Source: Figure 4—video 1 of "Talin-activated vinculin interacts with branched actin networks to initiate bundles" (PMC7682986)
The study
The authors use purified proteins, with no cells, to study how full-length human vinculin, activated by a talin fragment (VBS1, vinculin-binding site 1), affects the organisation and dynamics of actin networks.

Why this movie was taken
It imitates an adhesion site. Spots on a passivated, protein-repellent coverslip were coated with GST-tagged VBS1. A mix of 0.3 µM actin, 300 nM inactive vinculin, 18 nM Arp2/3 complex (makes branched actin) and 80 nM of its activator WAVE WA was then flowed in. TIRF microscopy images only fluorescence close to the glass. Actin carries Alexa-647 and vinculin Alexa-488 (caption); the blue-cyan signal is presumably actin, and whether vinculin is also displayed is unclear. Single panel; a circle labelled "Talin-VBS1 coated spot" marks the pattern. Text, arrows and grey insets (probably kymographs) were added by the authors. Methods give one image per 15 s; the clock reads 12:30 at the end, probably min:s. Many file frames are repeats. No scale bar is visible in the frames shown.

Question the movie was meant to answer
How do mobile branched actin networks behave at and away from a spot coated with talin VBS1 when vinculin is present?

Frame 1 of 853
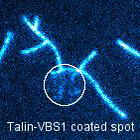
This is a minimal adhesion site built from purified proteins, with actin, vinculin, the Arp2/3 complex and its activator WAVE WA around a spot of immobilised talin VBS1. Arp2/3 bound to the side of an existing filament nucleates a daughter at roughly 70°, and both filaments then lengthen mainly at their barbed ends. In solution, vinculin's head masks the actin-binding site on its tail. From other work, talin VBS1 binds the head and relieves this inhibition, so vinculin should become active only on the spot, where its tail could grip filaments. The experiment asks whether such local activation anchors networks that otherwise drift over the passivated glass.

Polymerisation and probably branching are already under way. Filaments outside the spot carry side arms that leave their mothers at Y-shaped junctions, as Arp2/3 branches would, although a single image cannot exclude crossings. A branched network meets the spot's edge, where its filaments bend and run just inside the boundary, suggesting capture by vinculin but equally compatible with chance contact. Faint patches within the spot may be short captured filaments or, if vinculin is also displayed, recruited vinculin. Only motion over time can separate anchored from free actin.

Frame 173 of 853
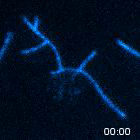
Vinculin is concentrated on the talin VBS1 spot, as expected if its head binds the immobilised fragment. Its Alexa-488 signal, shown separately from actin in one still without a clock, is about 2.5 times that of the surrounding glass, patchy, and no stronger at the rim than in the middle. Along the filaments outside it is almost at background, which fits a masked tail in solution, although sparse binding could go undetected. Recruitment shows where vinculin is, not that its tail is open or holding actin; in other work VBS1 does increase the binding of full-length vinculin to filaments (PMC11532549).

The actin network itself has not changed: every filament tip, branch junction and bend matches the opening view, and the clock only now reads 00:00, so that view was probably a still of this starting moment. The fainter filaments reflect a display change, not depolymerisation. The faint patches inside the spot do not follow the vinculin pattern, so bleed-through is unlikely. A spot coated with BSA instead of VBS1, in a companion movie, shows similar specks before any network arrives, so they are probably labelled actin sticking to the patterned surface rather than filaments captured by vinculin. Anchoring is still untested.

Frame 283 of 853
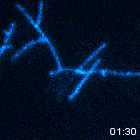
Actin filaments are now being held where they lie on the talin VBS1 spot, while the same filaments remain mobile beyond it. Over 90 s, the filament segment along the spot's edge and its two junctions barely shift, yet the arm reaching away swings through about 40° and the side arms flex. This is the behaviour expected if vinculin bound to VBS1 has exposed its tail and tethers filaments at several points.

Between 01:00 and the next image, a second filament lands across the edge, the event the authors mark "catch". It was probably the branched filament drifting alongside at 01:00. Its inner end then stays nearly put while its outer part pivots. On a BSA-coated spot in a companion movie, an early filament keeps turning as a whole from image to image, which makes nonspecific sticking a weaker explanation here but does not remove it.

Tethering does not stop polymerisation: side arms outside the spot lengthen, showing their ends are uncapped. The faint patches inside rearrange, and bright specks flash there at 00:45 and 01:00, so they are not stably held filaments.

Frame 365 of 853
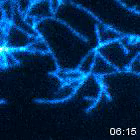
The captured actin now grows into a denser network on the talin VBS1 spot while its attachment holds. From 01:30 to 06:00 the junction farther from the caught filament moves by no more than about a fortieth of the spot's width, although the outer network it carries swings and bends. Such lasting restraint favours several vinculin–actin links over one passing contact, but nonspecific sticking is still not excluded.

The caught filament sprouts side arms from about 02:45, and by 05:15 they form a tight cluster on the spot. Local Arp2/3 branching and elongation explain this better than repeated captures, because the arms start as stubs and lengthen; vinculin tails may also gather them. The filament's inner end keeps growing, crosses the spot's far edge at about 04:00 and extends well beyond it by 06:15, so the hold is along its sides. At 0.3 µM actin only barbed ends should grow, since critical concentrations are about 0.06 µM at barbed ends and 0.6 µM at pointed ends (PMC2652108); this is therefore probably an uncapped barbed end.

Stubs outside also become long, branched arms, as expected with Arp2/3 and WAVE WA in solution. Two arms rooted at the spot meet by 03:15 and remain together, bracing each other, so entanglement may increasingly help restrain the network.

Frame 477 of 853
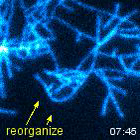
The spot-bound network is reorganising by catching more of itself: the free stretch of the caught filament, which had grown out beyond the spot, swings back and is then held in a sharply bent shape along the spot's perimeter. At 06:15 its distal part still stretched away from the cluster. By 07:00 it has hooked back into a U, and the bend barely changes through 07:45, although its tip still wavers; the authors mark "catch" on the 07:30 image. Thermal motion probably swung the stretch round. Because a bent filament tends to straighten, the lasting curve suggests new side attachments, most simply to VBS1-activated vinculin. Contact with neighbouring side arms or the glass could also hold it, and 45 s is a short test.

In contrast, two arms hanging off the network nearby swing widely, at times lying together and at 07:15 spread apart, with a branch of one reaching the tip of the other. They are hinged near their bases but otherwise free.

Actin assembly continues: the cluster grows denser, and a short side arm stands on the hooked limb at 07:45, consistent with Arp2/3 branching on restrained actin.

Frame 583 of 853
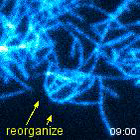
The captured actin on the talin VBS1 spot has folded into a closed loop, that shape is held, and a further arm is now caught beside it. At 07:45 the distal limb of the hooked filament still pointed away from the cluster. By 08:00 it has swung in to meet the cluster's edge, and its two limbs keep nearly the same outline through 09:00. This extends the short test in my last note: a bent filament that stays bent for a minute probably has several attachments, plausibly vinculin tails, although contact within the cluster could help.

Inside the loop, short side arms lengthen until they span it, and the limb's tip grows past the contact point. Monomer addition, probably with Arp2/3 branching, therefore continues on restrained actin.

Of the two arms hanging outside, one bows towards the loop at 08:45 and by 09:00 lies along its side, adding an outer rim that passes beyond the spot's edge at that side. The lower limb brightens where it lands, as two filaments lying side by side would. This looks like another catch, though it is seen here only in its first image. The other arm still swings; one of its branches reaches the loop by 08:45 and appears to bridge to it at 09:00, which alone does not establish a hold.

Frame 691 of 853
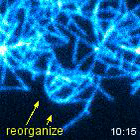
The loop caught on the talin VBS1 spot stays locked while the actin around it keeps moving. From 09:00 to 10:15 its outline and cross-spanning arms barely change, and the arm that folded onto its side stays there, so that was a lasting hold. The original loop has now kept its curve for over two minutes. Several VBS1–vinculin links probably share the load, with packed branches bracing the loop. Entanglement alone seems less likely: on BSA-coated spots in a companion movie, even dense networks change their arrangement more between images.

The remaining hanging arm shows what weak contact looks like. The branch that appeared to bridge to the loop at 09:00 has swung clear by 09:15, so that contact was brief. It, or a similar branch, lies against the loop again from 09:45, and the lower limb brightens at once, perhaps a new hold, while the arm's end still swings and bends.

Beyond the loop, filaments rearrange between images, yet several converge on a nearly stationary junction that brightens at 10:00. This is where the two arms rooted at the spot met earlier, so it is braced like the apex of a triangle on two anchored legs, which explains its stillness without vinculin away from the spot. New polymer, overlap or filaments settling closer to the glass could explain the brightening; vinculin bundling is possible but not shown, since this view does not reveal vinculin.

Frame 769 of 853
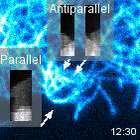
The actin held on the talin VBS1 spot takes in one more arm and thickens, while its curved shape persists for over four minutes. Between 10:15 and 10:30 the hanging arm's long end disappears, and in the same image the loop's lower limb straightens and brightens, so the arm probably folded onto the loop rather than leaving the TIRF field. The limb then stays near that level to 12:30, and the shoulder opposite the hanging arm levels off by about 11:00. This pattern suits filaments landing side by side more than gradual thickening, although overall brightening, from new polymer or display scaling, contributes.

The authors' insets, probably kymographs of the whole movie with time running downward, address polarity. In the "parallel" inset one actin front advances gradually, matching the caught filament's early growth, and later brightening arrives almost at once along the limb, as landing filaments would give. In the cluster above ("antiparallel"), fronts advance from opposite sides. If fronts mark barbed-end growth, vinculin probably holds filaments together whatever their relative direction. Branching could also place filaments side by side, so vinculin crosslinking is inferred.

The arm's base stays curved beside the loop, supporting a hold, and its remaining tip later lengthens. Beyond the spot, the network fills in and still rearranges; its stationary junction persists at least to 12:15.

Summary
In this cell-free adhesion site, immobilised talin VBS1 recruits vinculin to a spot on otherwise repellent glass. From other work, VBS1 binding promotes exposure of the actin-binding tail (PMC11532549), which would let vinculin tether filaments only there. Alexa-488 vinculin, shown in one still without a clock, fills the spot at about 2.5 times the surrounding signal. By 01:30 an actin segment along the spot's edge had barely moved while its outer arms swung, and a second filament was caught just after 01:00. Restraint did not stop assembly: from about 02:45 side arms sprouted from the caught filament, consistent with Arp2/3 branching, and formed a dense cluster by 05:15. Its inner end grew off the spot at about 04:00. By 07:00 this free stretch had swung back and bent into a U along the perimeter, and by 08:00 it had closed a loop. More actin then joined: an arm folded onto the loop's side by 09:00, a branch settled against it at 09:45, and the last arm's end probably folded on by 10:30. The lower limb brightened in steps at these times, then levelled off, suggesting that landing filaments packed side by side. The loop held its shape to 12:30.

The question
Branched actin networks are caught, held and progressively reorganised on the VBS1 spot, whereas away from it they mostly swing, rearrange and grow freely. For behaviour, the movie answers this well for one spot. The actin pattern on the spot usually stays almost the same between successive images (correlation mostly 0.9 or above), while outside it is largely reshuffled (mostly 0.1 to 0.6). Frames 1–283 show vinculin recruitment, the first restraint and the catch; frames 365–583 show branching, folding, loop closure and a further catch; frames 583–769 show the loop persisting and taking in more actin. For mechanism, the answer is partial. This movie contains no control, but a companion movie with BSA-coated spots and inactive vinculin does. There, networks can stay near the spot, perhaps pivoting on one point, but they keep changing their arrangement and show no lasting loop. This favours talin-activated vinculin over simple sticking, although two BSA spots of different network density are a limited comparison and weak nonspecific contact is not excluded. Bundling rests on brightening and on the authors' polarity insets, which hide much of the surrounding network at the end.

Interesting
1. The first loop roughly follows the spot's perimeter on two sides, although its filament had first grown straight off the spot. Filaments may be pinned within the disc and curl where anchorage ends. A rim richer in vinculin is less likely, because vinculin was no brighter at the rim than in the middle. The match is visible, but its cause is a guess. Spots of different shapes and sizes, with vinculin imaged throughout, would test it.

2. Held actin keeps elongating. The caught filament's inner end grows for minutes, and the limb's tip grows past the contact between 08:00 and 09:00. At 0.3 µM actin, only barbed ends are above their critical concentration (about 0.06 µM, against 0.6 µM at pointed ends; PMC2652108), so these are probably barbed ends. Vinculin here probably grips filament sides without permanently capping them, which is notable because activated vinculin can cap barbed ends in other assays (PMC11532549). Comparing single-filament elongation on and off spots would test it.

3. A filament junction outside the spot stays nearly still from about 08:45 to at least 12:15. It is where two arms rooted at the spot met by 03:15, so the anchored legs probably brace it like a triangle and extend the spot's restraint outward. Overlap with the surrounding network may add to this; confidence is moderate. Severing one leg, or imaging vinculin at the same time, would test it.

